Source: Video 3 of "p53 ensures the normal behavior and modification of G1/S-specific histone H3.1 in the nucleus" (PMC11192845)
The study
The authors use cultured human cells, including the H1299 cancer line, which lacks p53, to examine how p53 status relates to the behaviour and modification of histone H3.1 in the nucleus around the G1/S phase of the cell cycle.

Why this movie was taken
It is one of three FRAP recordings made without p53; three others were made with a p53 mutant (QM) expressed. The cells carry Dronpa, a reversibly photobleachable fluorescent protein, knocked in at the end of the HIST1H3A gene, so green reports H3.1-Dronpa. Cells were blocked with thymidine. Nuclear fluorescence was bleached for 0.5 s with a 488 nm laser at full power; the caption ties frames 1, 2 and 3 to the bleaching step. Images then followed every 5 min for 2–3 h (playback 1,000×). Single panel showing the nuclei numbered 3 and 4 in the paper's figure; which is which is not marked. No printed clock or scale bar. The file has 53 frames, some repeated, so exact frame times are uncertain.

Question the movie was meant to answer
After bleaching, does H3.1-Dronpa signal return in the nucleus, and if so, when and where?

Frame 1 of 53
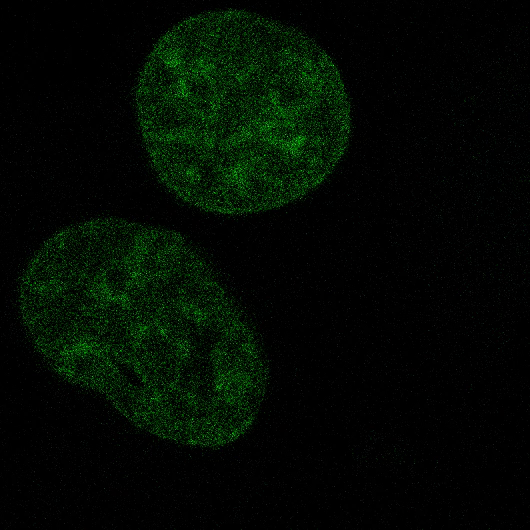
These are two interphase nuclei whose chromatin carries H3.1-Dronpa. H3.1 is the replication-coupled H3: in other work, cells make most of it around S phase, import it bound to H4 and chaperones, and CAF-1 deposits it behind replication forks. Once in nucleosomes it exchanges very slowly. Thymidine starves forks of dCTP, so these p53-lacking cells are probably held near G1/S, although single cells may sit in early S.

The bleach will darken Dronpa without removing the histone. Returning signal could mean arrival of newly made or unbleached H3.1 and, if it persists in chromatin-like patterns, its incorporation. Dronpa can also switch back on by itself, so recovery alone would not prove deposition.

Both nuclei still fluoresce throughout, so this is probably the pre-bleach state. The signal is patchy, with brighter clumps that probably mark denser chromatin and darker pockets that are probably nucleoli, where chromatin is sparse. Neither nucleus shows condensed mitotic chromosomes, and both have smooth, intact outlines; the lower one is elongated, with a shallow indentation and a dark pocket just inside it. The surrounding cytoplasm is almost dark, so any free H3.1-Dronpa pool there is too small to see. The rounder nucleus is about a third brighter, perhaps from more tagged histone or a better focal plane.

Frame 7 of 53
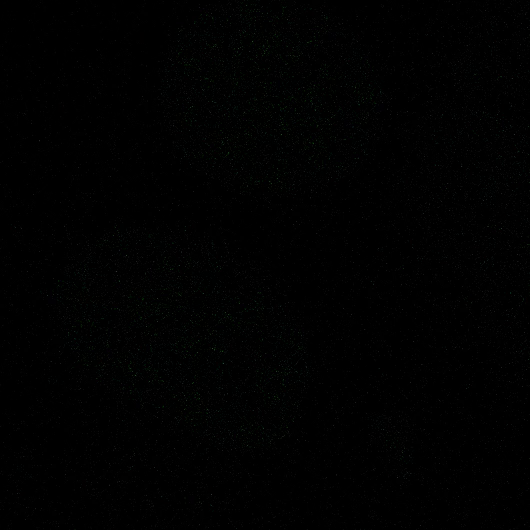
The bleach switches off almost all the H3.1-Dronpa in both nuclei, down to about 1% of the earlier signal, and by now each nucleus has already climbed back to roughly 4–5%. The dark minimum comes in the first two images after frame 1, and the rise starts in the next one, so the faint haze seen here is the beginning of recovery and not only Dronpa that escaped the pulse. The histones themselves should still sit in their nucleosomes, though the chromatin clumps and nucleolus-like pockets cannot yet be made out.

Because the dimming spans both nuclei in full, little bright H3.1 remains within them to spread from one region to another. The early return therefore needs newly made or imported H3.1-Dronpa, or old molecules switching back on. It appears at similar speed in both nuclei, and this frame cannot separate the two sources. With forks probably stalled by thymidine, replication-coupled deposition should be low.

The nuclei keep roughly their sizes. They shift the same way sideways, which suggests drift, but also move slightly apart, so small movements of the cells probably add to it.

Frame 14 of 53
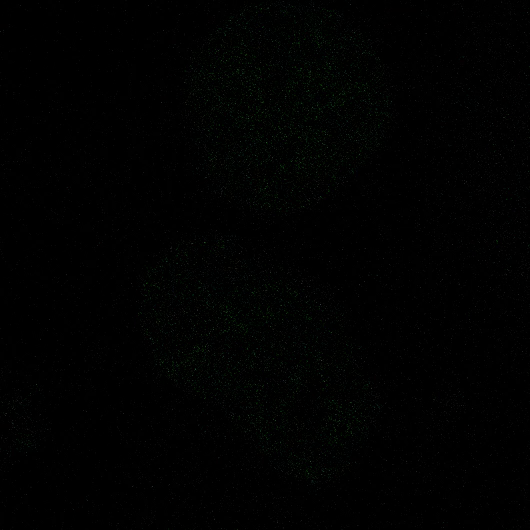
Both nuclei keep regaining H3.1-Dronpa signal, about doubling since frame 7 to roughly 9% of the pre-bleach level. The rise is steady from image to image. It appears across each nucleus at once, with no front moving in from the rim, and relative to its own starting brightness each nucleus has recovered about equally, although the rounder one looks brighter. Darker pockets, probably nucleoli, begin to show again in the elongated nucleus, so the signal seems to follow chromatin.

New or imported H3.1 entering chromatin at many scattered sites could produce this, through residual replication or repair despite thymidine. Old nucleosomal Dronpa switching back on would restore the same pattern, and equal fractional recovery in two nuclei of different brightness is what it would predict; a histone supply that scales with tagged-gene expression would do so too. Dronpa's dark state is generally regarded as long-lived, which makes switching less obvious but does not exclude it.

The elongated nucleus also narrows and its side indentation deepens, probably as the cell changes shape or the nucleus tilts. Neither nucleus shows chromosome condensation.

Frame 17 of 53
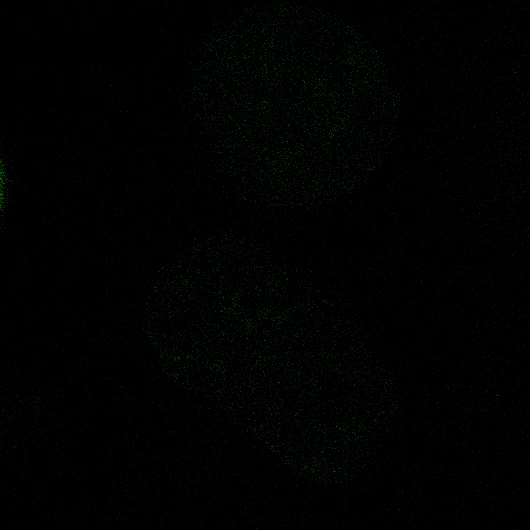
Both bleached nuclei continue to regain H3.1-Dronpa, reaching about 10% of their pre-bleach signal. The gain over these three images is small, close to the flicker between neighbouring frames, but it extends the same steady climb. Continued arrival of H3.1 into chromatin would do this, at a slow pace fitting forks short of dCTP; a low rate of Dronpa switching back on would look the same. The signal stays spread through each nucleus, without a bright rim or discrete foci that would suggest local deposition.

A third, much brighter body now enters at the edge of the field, after only a trace there in the two preceding frames. Its smooth, curved border suggests a neighbouring nucleus whose H3.1-Dronpa escaped the bleach, though so little is visible that a dying cell or debris remains possible. The two nuclei shift slightly the same way, so drift probably helps bring it in, perhaps along with cell movement. If it is a nucleus, it shows that unbleached chromatin is still readily detected, so the dimness of the other two reflects incomplete recovery rather than failed imaging.

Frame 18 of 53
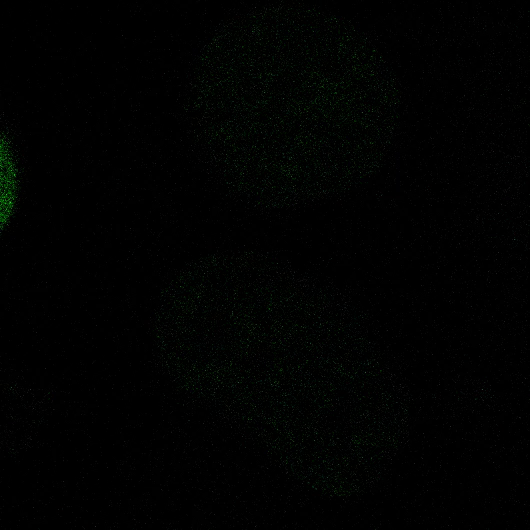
The brighter body is now more clearly a neighbouring nucleus with abundant fluorescent H3.1-Dronpa: a wider slice has entered, with a smooth convex border and signal filling it up to the edge. Its chromatin probably lay outside the bleached area.

The rounder nucleus stays almost still while the bright one advances and the elongated one shifts away from its round neighbour. This weakens my earlier suggestion that drift carries the newcomer in; crawling cells or repositioned nuclei fit better, since H1299 cells are motile and a thymidine block does not stop migration.

The two bleached nuclei change by less than an image's flicker in this single step, staying near 11% of their pre-bleach signal, so H3.1 supply or Dronpa reactivation remains slow. The newcomer is an imperfect control, because it has also escaped most of the earlier imaging scans. Since 488 nm light switches Dronpa off, those scans could be suppressing some recovery; whether the newcomer fades once inside the field would help test this.

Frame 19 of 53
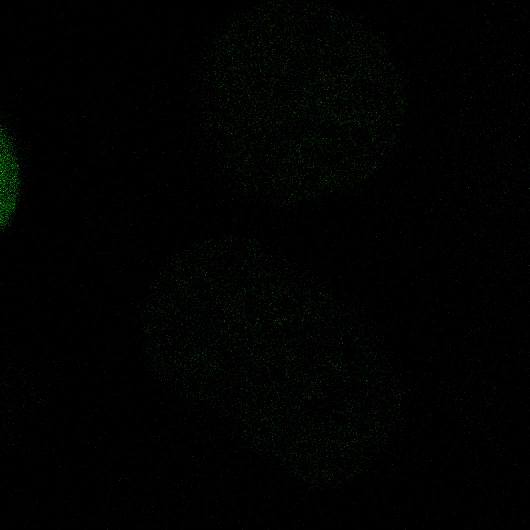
The cells keep repositioning their nuclei while H3.1-Dronpa goes on rising slowly, to nearly 12% of the pre-bleach signal in both bleached nuclei. The elongated nucleus moves toward the bright newcomer's side and closes some of its gap with the round nucleus, which shifts slightly the opposite way. The newcomer edges only a little farther in. A drifting field would carry all three together, so these differing paths further support crawling or cytoskeletal pulling on individual nuclei. The elongated nucleus keeps its indented outline, so it is mostly being displaced rather than reshaped.

The one-frame gain is small, but it is shared by both nuclei and continues their earlier trend; no focus or rim appears. Slow H3.1 supply to many sites, or Dronpa reactivation, therefore still outruns any loss during imaging.

The newcomer's edge stays bright after at least one more scan. That is weak evidence against strong switching-off by each scan, because the visible slice is narrow and fresh chromatin is still entering.

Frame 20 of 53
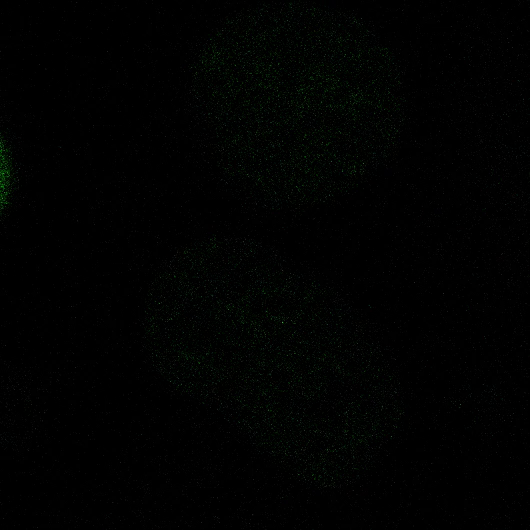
The neighbouring nucleus with bright H3.1-Dronpa now backs out of the field, leaving a narrower and dimmer slice, while the round and elongated nuclei barely move. With the other nuclei almost still, this retreat is not field drift. The reversal favours a nucleus rocking or rotating as its cell changes shape over steady crawling inward, which I had leaned toward.

The newcomer's dimming might look like Dronpa being switched off by the scans, but its softer border suggests that only the thin, sloping edge of the nucleus remains in the optical section. It therefore does not settle how much each scan costs the signal.

The two bleached nuclei are about as bright as in the previous image, near 12% of their pre-bleach signal, and one unchanged image is too short to call a pause. Slightly darker pockets in the elongated nucleus, probably nucleoli, still fit chromatin-bound H3.1, but no local focus or bright rim marks a site of deposition.

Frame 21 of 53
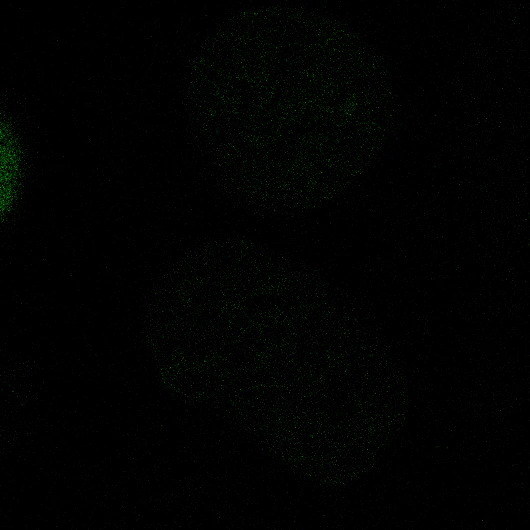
The bright neighbouring nucleus swings back into the field after its one-frame retreat, showing a wider slice with strong H3.1-Dronpa signal. This back-and-forth supports a nucleus rocking or being repositioned within its cell more than one crawling steadily inward. Its brightness returns along with its width, so the dimming in the previous frame was probably mostly geometric, as only the nucleus's thin edge was in view. Dronpa switched off by the scans would not be expected to rebound so quickly, although newly entering chromatin still limits that test.

The round nucleus shifts slightly toward the newcomer while the elongated one stays nearly in place, so the nuclei are still moving independently.

Both bleached nuclei stand at about 12% of their pre-bleach H3.1-Dronpa, a step too small to judge alone but in line with their slow climb since the bleach. Small brighter patches in the round nucleus and in one lobe of the elongated one barely exceed the speckle, so they are not yet evidence of local deposition. The slow gain fits little new H3.1 entering chromatin at a time, or gradual Dronpa reactivation.

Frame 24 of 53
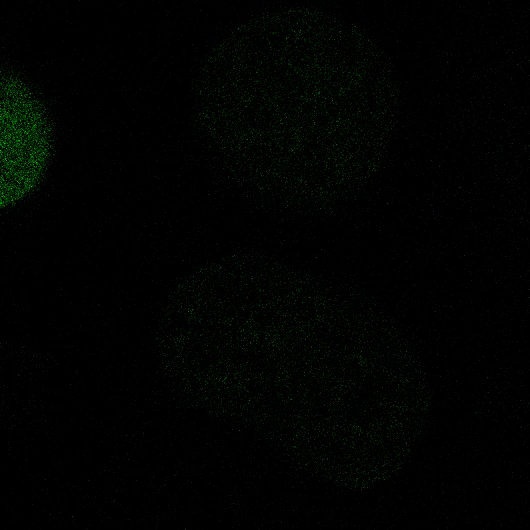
The neighbouring cell now carries its nucleus steadily into the field: the bright H3.1-Dronpa slice more than doubles in width over three successive advances. I favoured rocking in place earlier; this sustained progress fits net migration better, with the brief retreat as a pause or wobble. Part of the motion is shared, since both bleached nuclei shift the same way, but less far. The elongated nucleus also moves away from the round one and its indentation becomes shallower, probably as cytoskeletal forces change or the nucleus tilts.

Both bleached nuclei gain signal, to just over 13% of their pre-bleach level, while the newcomer's chromatin holds its brightness through the same scans. The gain therefore comes from the bleached nuclei themselves and not from brighter imaging, and Dronpa switch-off per scan cannot be strong, although thicker nucleus entering the optical section could hide modest loss. Slow H3.1 supply or slow Dronpa reactivation is left to set the pace.

The small brighter patches seen earlier have not persisted, so they were probably noise rather than stable deposition sites.

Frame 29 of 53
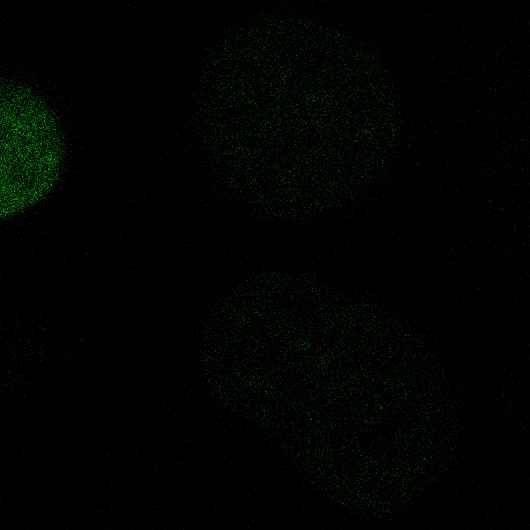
H3.1-Dronpa keeps rising slowly, to about 15% of the pre-bleach signal in both bleached nuclei, while the cells keep repositioning their nuclei. Neither nucleus forms a lasting focus or bright rim, so the gain is spread through the chromatin. Slow H3.1 supply and deposition would do this, as expected if thymidine still restrains replication, and so would gradual Dronpa reactivation.

The elongated nucleus moves most, mainly in the last three frames, away from both neighbours. It also becomes a little narrower, with a shallow notch appearing on the side facing the round nucleus. Its cytoskeleton is probably pulling or squeezing it, though a tilt in the optical section could look similar. The other two nuclei share only a small shift, so drift explains little of this movement.

The bright newcomer advances, slips back slightly, then regains its position, so my previous "steadily" was too strong; migration with wobble fits better. Its chromatin keeps its brightness while the bleached nuclei gain, again arguing against drastic switch-off by each scan.

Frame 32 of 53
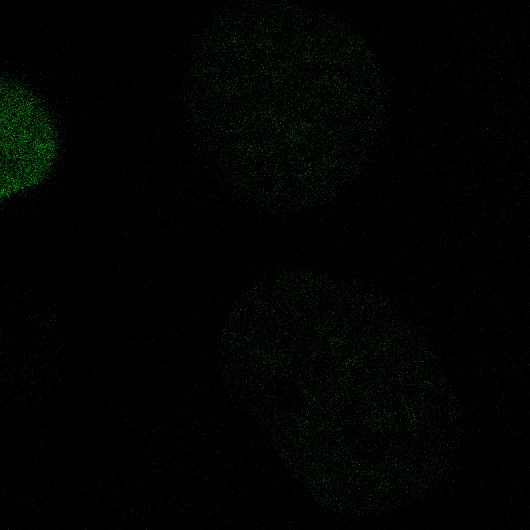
The cells keep shifting and reshaping their nuclei as H3.1-Dronpa creeps upward, to about 16–17% of the pre-bleach signal. The round nucleus moves away from the elongated one, mostly in the first two frames, then slips partly back. Sideways, these two nuclei move in opposite directions, so drift cannot explain all of it. The bright neighbour advances briefly and then withdraws, with its lower border pulling in most, which again fits wobble or rotation within a motile cell.

The elongated nucleus loses its notch facing the round nucleus within one frame, and the older indentation on its opposite side also fills, leaving a smoother, broader oval. A darker pocket, probably a nucleolus, now stands out just inside that indented side and separates from the edge. These changes together favour a tilt or a different optical section, so the squeezing I suggested earlier is less likely.

The round nucleus looks slightly brighter and patchier at the end. The brightening fits the rise already under way, from H3.1 entering chromatin or Dronpa switching back on; the patches would have to persist to mean local deposition. Neither nucleus has a bright rim or distinct deposition foci.

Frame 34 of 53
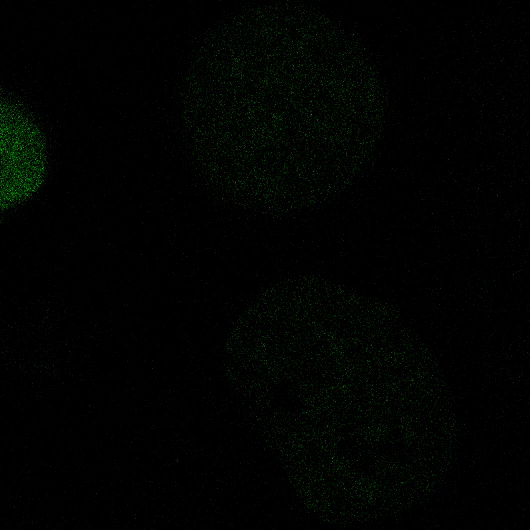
The two bleached nuclei gain a little more H3.1-Dronpa, to between 17 and 18% of their pre-bleach signal. The patches I flagged in the round nucleus last time have evened out and moved rather than growing in place, so they were probably noise or focus, not deposition sites, but the overall brightening has held. Two darker pockets, probably nucleoli, stand out better in the elongated nucleus. This fits signal on surrounding chromatin, whether from slow H3.1 incorporation or from Dronpa switching back on in old nucleosomes, although a better focal plane could also sharpen them.

The elongated nucleus narrows slightly and regains a shallow shoulder facing the round nucleus. Such quick reversals again favour tilting over lasting deformation.

The bright neighbour withdraws over both steps while staying strongly fluorescent. All three nuclei share a small shift along the same axis, probably drift, but only the neighbour retreats clearly sideways, so its own cell is probably moving or turning it.

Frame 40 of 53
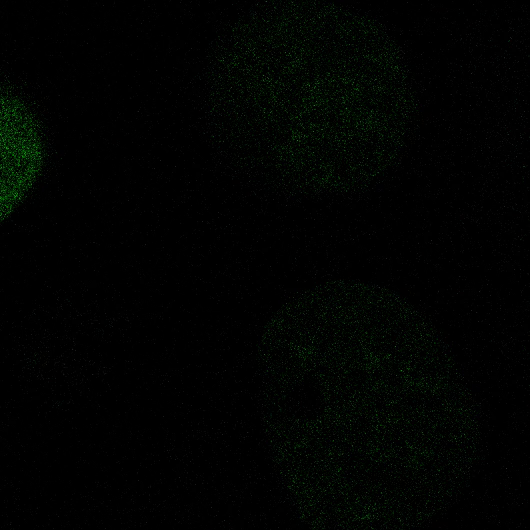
H3.1-Dronpa recovery slows in this stretch: both bleached nuclei end near 18% of their pre-bleach signal, only marginally above the start, after the round one briefly read higher. The round nucleus ends with a fainter flank facing the bright neighbour and more signal toward the other side. That one-sided pattern looks more like a tilt out of the optical section than local deposition, and it would lower the reading, so some of the slowing is probably geometric.

The elongated nucleus fills out its indented side into a smoother oval, while one probable nucleolus sharpens and the other pocket seen earlier fades. A changed optical section explains this best, and the dark nucleolus still points to chromatin-bound signal.

Both bleached nuclei shift unevenly away from the neighbour. The neighbour's visible slice narrows slightly, regains width, and ends taller, with a straighter lower border, so it is probably turning rather than continuing its retreat. Its chromatin is about a tenth dimmer than before, from focus or gradual imaging loss, yet remains far brighter than the bleached chromatin.

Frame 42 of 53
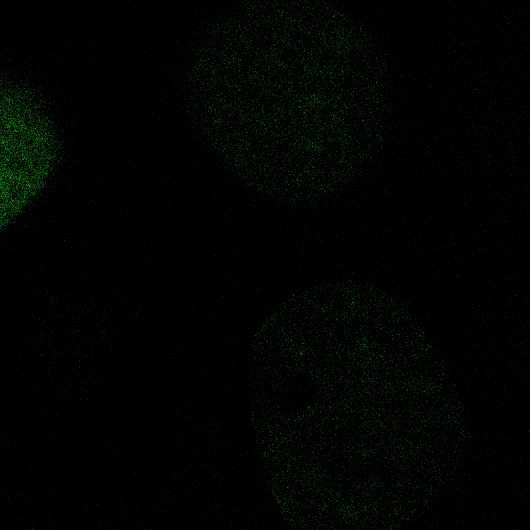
The bright neighbouring nucleus pushes back into the field, mostly in the first step, while the round nucleus moves toward it and the gap between them narrows. These opposed sideways movements rule out drift as the sole cause and fit motile cells repositioning their nuclei. The elongated nucleus also shifts toward the neighbour's side, but less far.

H3.1-Dronpa rises again in both bleached nuclei, to about 20% of the pre-bleach signal. In the round one the faint flank fills in at the same time, so part of its gain is probably the tilted flank returning to the optical section; the elongated nucleus gains about as much. In the elongated nucleus a shallow notch facing the round one appears and is gone a frame later, again more like a changing optical section than a lasting deformation.

The elongated nucleus's probable nucleolus remains dark and sharply outlined, so the signal still appears to follow chromatin, whether through slow H3.1 incorporation or old Dronpa switching back on. A small bright speck beside it is too brief to call a deposition site.

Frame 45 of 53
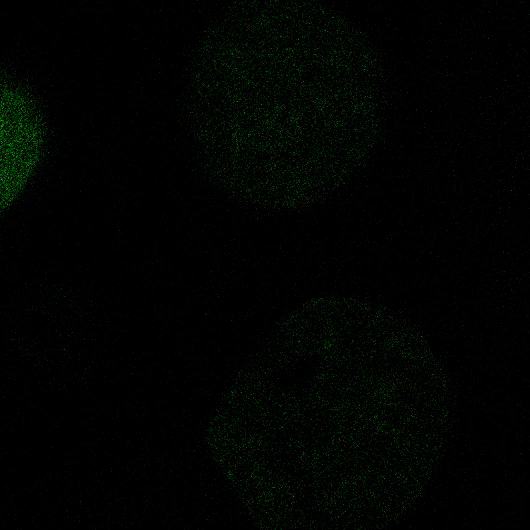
The elongated nucleus turns within its cell while H3.1-Dronpa inches up. Its lower flank bulges toward the bright neighbour's side over three steps, mostly in the last, while the flank above straightens. Its probable nucleolus moves toward the round nucleus even though the nucleus's facing edge recedes slightly. Measured about the nucleus's centre, the nucleolus swings clockwise by roughly 45° at a nearly constant distance, as in-plane rotation would do. The cytoskeleton probably drives it, and because it builds in one direction it looks less like the brief optical-section changes I favoured before. Some tilt probably contributes, as the nucleolus also blurs.

The bright neighbour withdraws progressively, reversing its last advance, but its remaining slice stays strongly fluorescent. The round nucleus shows little net movement.

The round nucleus reaches about 22% of its pre-bleach signal and the elongated one stays near 20%, with no bright rim or lasting focus in either. Chromatin can therefore be turned with its nucleus without any visible burst of H3.1 refilling, consistent with histones staying in place and supply or Dronpa reactivation remaining slow.

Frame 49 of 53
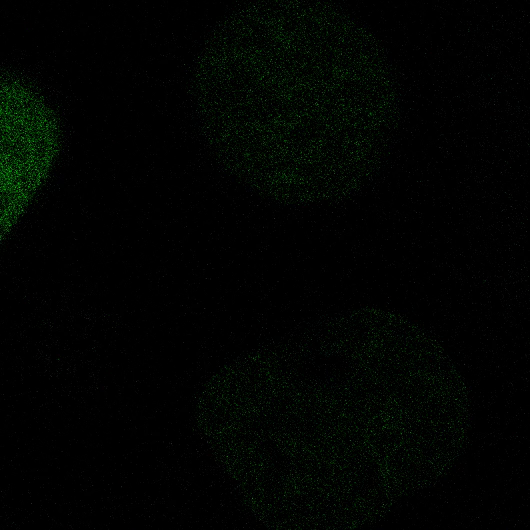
The elongated nucleus keeps turning, and its side with the probable nucleolus now comes round to face the round nucleus. Its lobe on the bright neighbour's side moves up toward the round nucleus as its apex and nucleolus slide away from that neighbour. This shared turning sense supports the in-plane rotation I suggested last time. The edge facing the round nucleus first flattens, then sinks into a notch beside the nucleolus. The indentation this nucleus had from the start also lay beside a dark pocket, so the notch is probably that old indentation turned round and reopening rather than a new fold. Cytoskeletal pressure could deepen it, though a tilt that thins chromatin over the nucleolus could add to it.

The bright neighbour advances again and its lower border extends, mostly after the first step. All three nuclei shift similarly in the last step, so drift probably contributes there.

H3.1-Dronpa ends slightly higher, at about 23% of the pre-bleach signal in the round nucleus and 21% in the elongated one; brief patches in the round one do not persist. Nuclear turning is not accompanied by any visible local refilling.

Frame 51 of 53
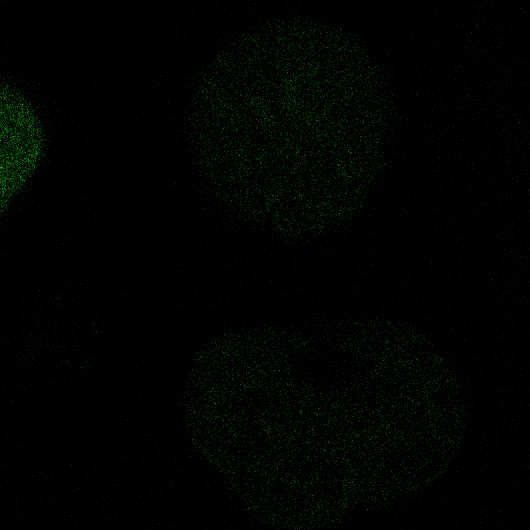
The round nucleus moves toward the elongated one over both steps, while H3.1-Dronpa gains nothing further. The elongated nucleus continues the turn I described: its lobe on the bright neighbour's side rises toward the round nucleus as the opposite lobe settles slightly, leaving the two nearly level in a heart-like outline. Because these movements oppose each other, drift cannot explain them alone; cytoskeletal forces in the two cells are the probable cause.

The inward notch persists and deepens, which strengthens the case for a real indentation. The probable nucleolus below it broadens and blurs into the dim chromatin at its rim, though, so tilt or focus probably contributes.

The neighbour barely changes at first, then withdraws, its remaining chromatin still bright. The elongated nucleus shifts less far the same way, so some of that step may be shared drift.

The round nucleus reads slightly lower than before, probably through focus as it moves, and the elongated one holds near 20% of its pre-bleach signal; neither forms a lasting focus. This late in the recording, H3.1 supply and deposition plus Dronpa reactivation have restored only about a fifth of the original signal.

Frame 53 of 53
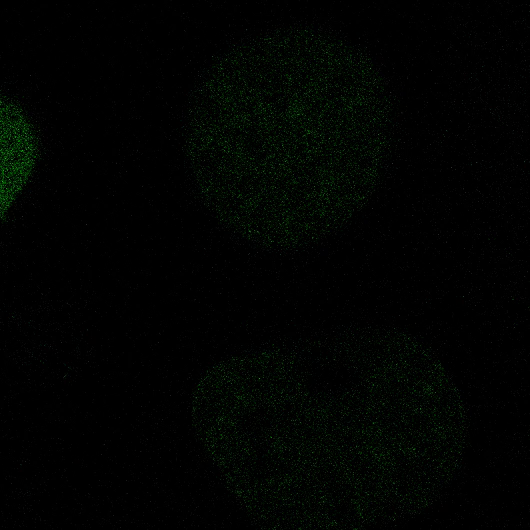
The recording ends with a little over a fifth of the pre-bleach H3.1-Dronpa signal back in both bleached nuclei, about 23% in the round one and 21% in the elongated one. They remain far dimmer than the unbleached neighbour, without a bright rim or lasting focus. Slow H3.1 supply and deposition fit a thymidine-restrained cell, but the gradual recovery could equally be Dronpa switching back on, and p53's role needs the QM recordings for comparison.

All three nuclei shift the same way, so drift probably contributes. On top of that, the elongated nucleus's lobe on the neighbour's side settles more than its other lobe, a small step back after a much larger turn. Its probable nucleolus becomes more compact and sharper, and a second dark pocket emerges in that lobe, so focus or tilt probably explains the earlier blurring. The notch is still present, and the signal still follows chromatin around the pockets.

The neighbour barely moves sideways at first, then withdraws while staying strongly fluorescent, so moderate imaging losses remain possible but drastic ones unlikely.

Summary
H3.1 is the replication-coupled H3. In other work it is deposited mainly behind S-phase forks and then exchanges slowly, so a thymidine-blocked cell should refill a bleached nucleus slowly. Before the bleach, both nuclei carried clumped H3.1-Dronpa signal around probable nucleoli (frame 1). The bleach left about 1% of it (frames 2–3). Signal then rose in both nuclei from frame 4: about 5% of the pre-bleach level by frame 7, 9% by frame 14, 15% by frame 29, 20% by frame 42 and 21–23% by frame 53. The climb slowed with time and was nearly flat in the last few frames. A bright, apparently unbleached neighbour entered from about frame 17, moved in and out, and became about a tenth dimmer, so brighter imaging does not explain the rise. The elongated nucleus turned clockwise, by roughly 75° between frames 42 and 51, carrying its nucleolus and probably its old indentation round to face the round nucleus. No mitotic condensation appeared.

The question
The movie answers it largely. H3.1-Dronpa signal returns at once and gradually, but only to about a fifth of its starting level. It reappears through both nuclei together, at nearly the same fraction of each nucleus's own starting brightness, and spares probable nucleoli, without a rim, an advancing front or lasting foci. Times are uncertain: no two images are duplicates, so at the stated 5 min spacing the 53 images would span just over 4 h, longer than the 2–3 h in the caption. The movie cannot tell newly supplied H3.1 from Dronpa switching back on, and focus affects faint signals. It cannot show whether p53 status matters. In the companion recordings, by about image 28, bleached nuclei had regained roughly 14% and 30% without p53 and 23–28% with QM, so the ranges overlap there.

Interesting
1. The neighbour is about as bright as the round nucleus was before bleaching and brighter than the elongated one was, but its chromatin signal is much more even than in either. It may be at another cell-cycle stage, have a different chromatin organisation, or lie in a different optical section. I am fairly sure of the evenness and unsure of the cause. DNA content, EdU and z-stacks would test this.

2. The elongated nucleus rotates, and its notch beside a nucleolus late in the movie is probably the indentation it had at the start, seen after the turn. The outline also looks somewhat larger late, by perhaps a tenth or more, although partly out of the field. Cytoskeletal pulling could turn it, and flattening or growth under the block could enlarge it. The rotation is fairly certain, the enlargement less so. Z-stacks with a lamin marker and actin or microtubule drugs would help.

3. Both nuclei recover nearly the same fraction despite about a one-third difference in starting brightness, and much of the clumped pre-bleach pattern seems to return, especially in the elongated one. Dronpa switching back on in old nucleosomes predicts both; new H3.1 supplied in proportion to tagged-gene expression could also do it. Confidence in the cause is low. A fixed-cell control, cycloheximide, and reactivating old Dronpa with 405 nm light would separate them.

